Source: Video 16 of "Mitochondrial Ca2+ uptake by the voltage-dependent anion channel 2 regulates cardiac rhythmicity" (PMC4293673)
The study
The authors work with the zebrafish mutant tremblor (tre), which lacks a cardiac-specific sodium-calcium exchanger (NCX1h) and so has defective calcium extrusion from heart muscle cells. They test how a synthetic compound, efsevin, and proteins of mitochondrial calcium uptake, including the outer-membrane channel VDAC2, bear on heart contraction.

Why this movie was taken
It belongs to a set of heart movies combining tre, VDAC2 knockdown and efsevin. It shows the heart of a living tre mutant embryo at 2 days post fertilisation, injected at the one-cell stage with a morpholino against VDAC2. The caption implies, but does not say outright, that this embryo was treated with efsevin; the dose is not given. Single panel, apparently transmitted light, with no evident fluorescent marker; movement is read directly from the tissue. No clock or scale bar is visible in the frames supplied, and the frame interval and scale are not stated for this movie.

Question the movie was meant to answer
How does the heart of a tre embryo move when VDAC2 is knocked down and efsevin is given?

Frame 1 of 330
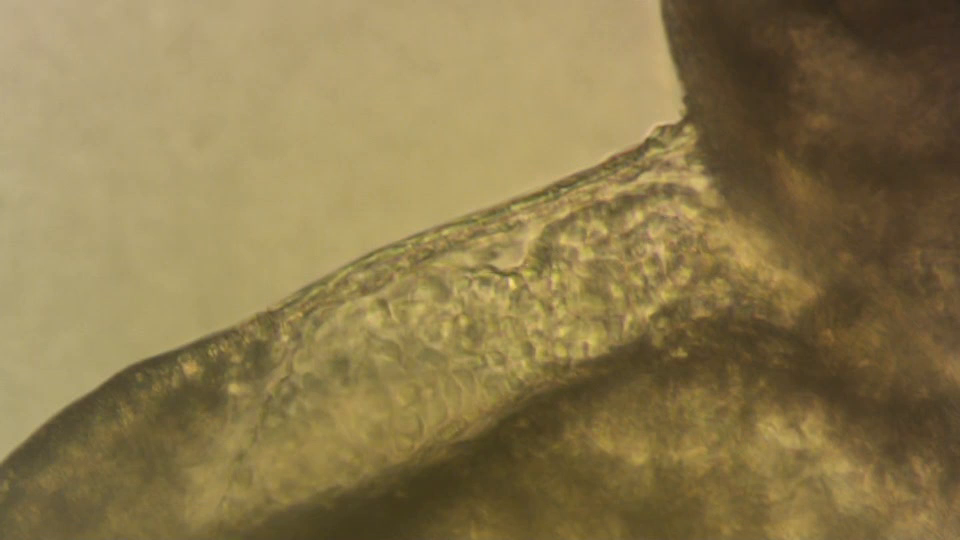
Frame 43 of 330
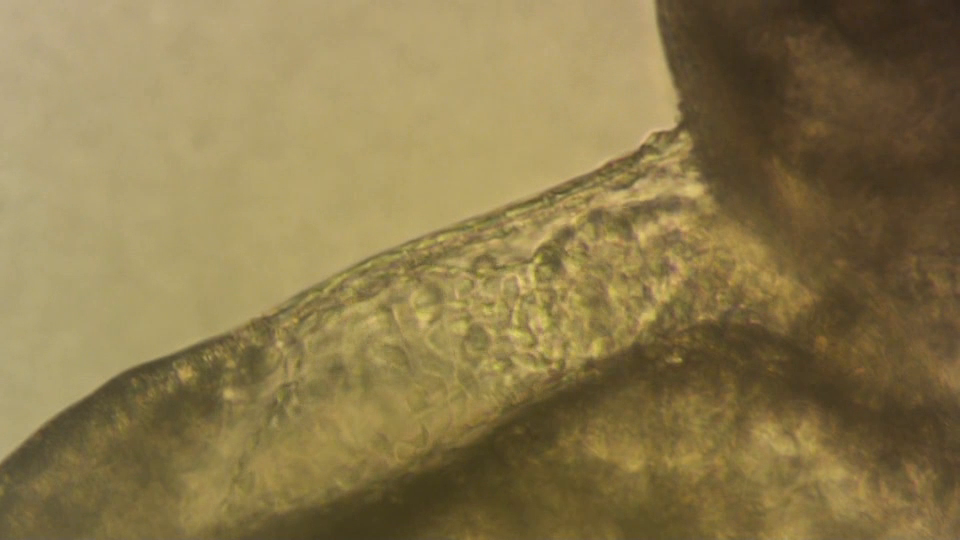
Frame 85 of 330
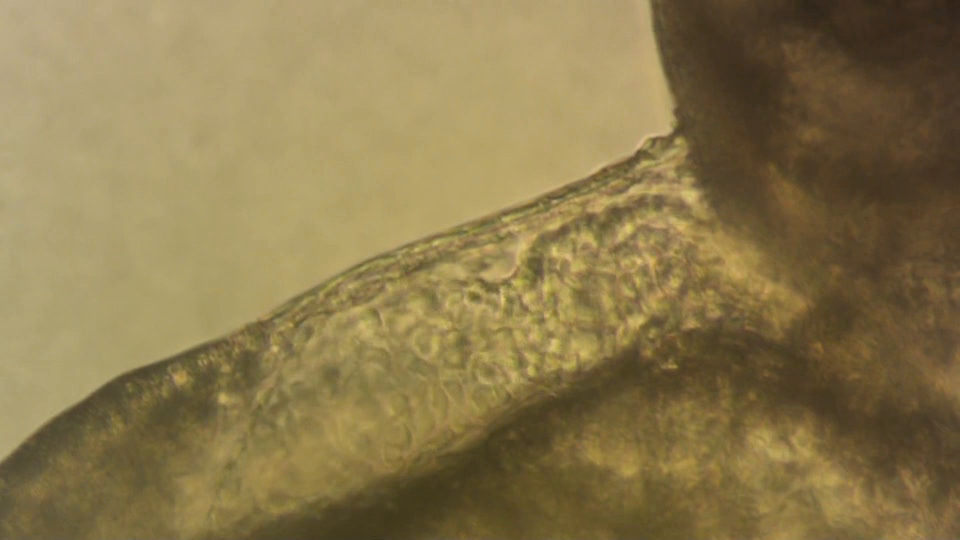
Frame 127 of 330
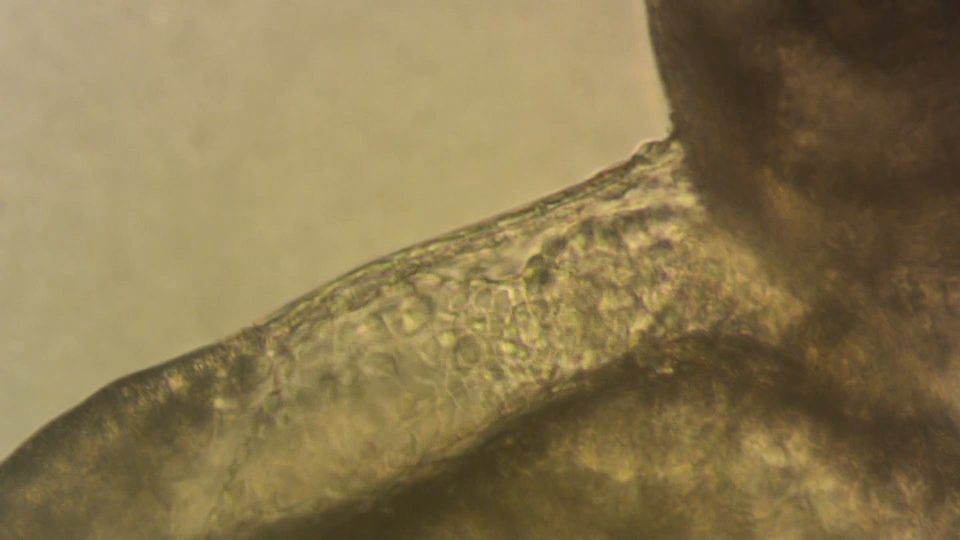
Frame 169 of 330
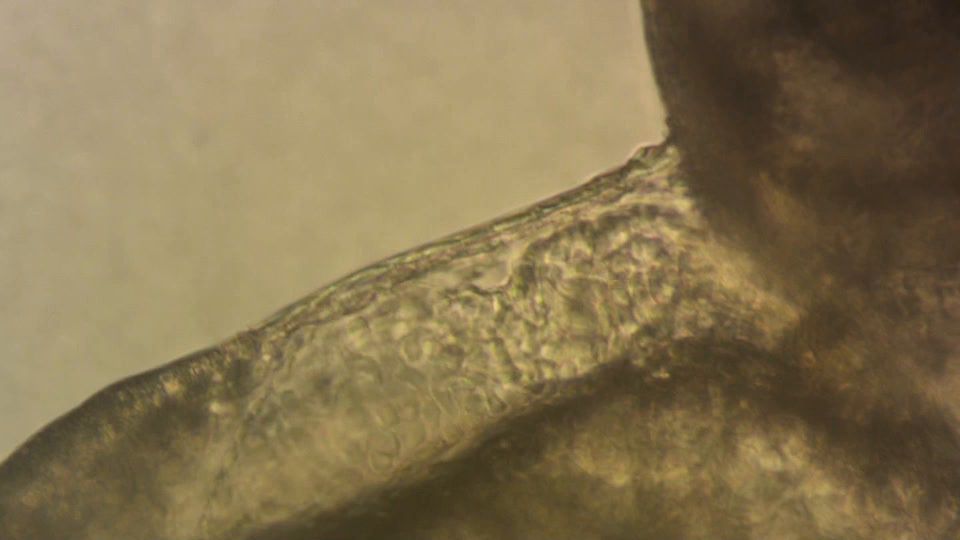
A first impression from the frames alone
A regular, ordered two-part beat in a tre heart with VDAC2 knockdown. Seen: the head-side wall snaps inward near frames 18, 103, 186 and 272 (intervals 85, 83 and 86 frames), each time after the yolk-side surface sinks, and the same outlines return. Established: tre hearts without NCX1h are expected to contract without coordination, and a later paper summarises VDAC2 knockdown as abolishing efsevin's rescue. Inference: this single embryo does not look like failed rescue. Partial knockdown, a VDAC-independent action of efsevin, a naturally coordinated tre escaper, or residual paced rhythm without useful output are all open, and treatment is only implied by the caption.

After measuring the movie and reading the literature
A mutant heart captioned uncoordinated actually beats regularly
In the one movie captioned as showing that efsevin cannot restore coordinated beating without VDAC2, the fish heart beats slowly and regularly with both chambers on one rhythm, as the paper's own bar chart reports for about 45% of such embryos.

What could not be tested comes first. Video 16 is the only movie of its condition, and its genotype, knockdown and treatment cannot be checked. A test I added, local area change, did not secure the normal order of atrium then ventricle: three of four boxes on the yolk-side chamber shrink only during the recoil after the ventricular beat, and one, nearest the junction, shrinks before it in three of three beats. The same test finds clean atrium-first order in three of three beats of Video 3, the efsevin-rescued tre heart. The headward shift of the atrium in Video 16 may therefore be passive pull by the ventricle.

The regular beat itself is plain. After the slide of the field is removed, the heart returns to the same appearance every 84-85 frames over three cycles, with correlations of 0.72, 0.68 and 0.63. Ventricular snaps fall where the first reader put them and follow the atrial motion by 8-10 frames in three of three measured beats. Across the ventricle, emptying runs from the junction towards the outflow in four of four beats. Video 15, tre with the morpholino and no stated efsevin, has no recurring beat. Untreated Video 2 recurs partly every 30 frames, so regularity alone is a poor test of rescue. Timed against Video 14, Video 16 would beat about 21 times a minute, an inference.

Against the caption this is a surprise, because it says efsevin cannot restore coordinated contractions in the absence of VDAC2. Against the data it is not: Figure 4E reports 45.3% of such embryos coordinated, against 71.2% with efsevin alone, and Figure 4F reports 54.1% in VDAC2 nulls lacking NCX1. The Results say attenuated; a later paper says abolished.

The likeliest account is that this embryo belongs to the coordinated class and the caption overstates. A swapped file, or authors who did not count so weak and slow a beat as coordinated, remain possible. Natural escapers are a serious share of the class: about 18-20% of tre hearts contract without efsevin, with or without the morpholino, and about 14% in a later study. Residual VDAC2 or another isoform is possible but untested here.

What is left is a correction to how one movie is read. It does not look like a failed rescue, and it does not show a full one. Whether rescue with little VDAC2 gives a slower, weaker or ventricle-driven beat needs many genotyped embryos.

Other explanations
1. Wrong file or label. For: caption and movie disagree. Against: nothing independent; Video 15 fits its own label. About 0.2. 
2. Natural escaper (a subset of the best explanation). About 18-20% of tre, with or without VDAC2 morpholino, are scored as contracting without efsevin (Figures 4E, 7B); if additive that could be about 40% of the 45% class (my arithmetic). Not excluded. 
3. The authors do not count this as coordinated, because it is weak, slow, or ventricle-driven with a largely passive atrium. For: area changes smaller than in Video 3 and 3 of 4 atrial boxes falling only in the recoil. Against: strict regularity; Methods describe tre as chaotic with rare intermittent contractions. About 0.1. 
4. Wrongly genotyped sibling. Against: a period six times that of Video 14. About 0.02. 
5. Re-entrant rhythm like the periodic part of Video 2. Against: one period in both chambers here. About 0.02. 
6. Drift or focus artefact. Against: survives registration and is localised to the heart; late signal in the first yolk box is probably blank-margin fill (inference), and a moved box stays within 3%. Skin and yolk control boxes still range 3-4%, so the 8% atrial range is a weak signal. About 0.01.

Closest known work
Nearest: PMC4293673 (opened; source). Same condition, with nearly half the embryos coordinated; what differs is only that the caption of this movie says the reverse. PMC7279994 (opened, passages): says transient VDAC2 knockdown 'abolished' the restoration, stronger than the source's 45%. PMC8416314 (opened, passages): about 14% of control NCX1-deficient hearts show coordinated contractions, and VDAC1 or VDAC2 but not VDAC3 overexpression restores rhythm; the passages read have no efsevin with VDAC2 knockdown. Langenbacher 2005 and Ebert 2005 could not be opened. Left as new: only that the caption and its movie disagree, and the timing measured in one embryo.

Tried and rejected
Atrial axial motion as proof of atrial contraction: rejected after a check, since it coincides with ventricular emptying. Whole-atrium area minima (78, 144, 252, 314) are unevenly spaced, on a flat trough, and were not used for timing. Axial lag beyond the ventricle middle: unreliable (r 0.4-0.5). Recurrence alone as a test of rescue: rejected because of Video 2. Codec artefact for Video 2's interval: unlikely, as the ninth peak is at 273 rather than 270. First yolk box: replaced. The 165-frame period for Video 15: record-length effect; recurrence only r = 0.14 at lag 13. Its strain traces do wobble (about 15-20 frames) with no repeat. Fractional shortening: not reported, walls not both sharp. Video 13: refused, limit reached.

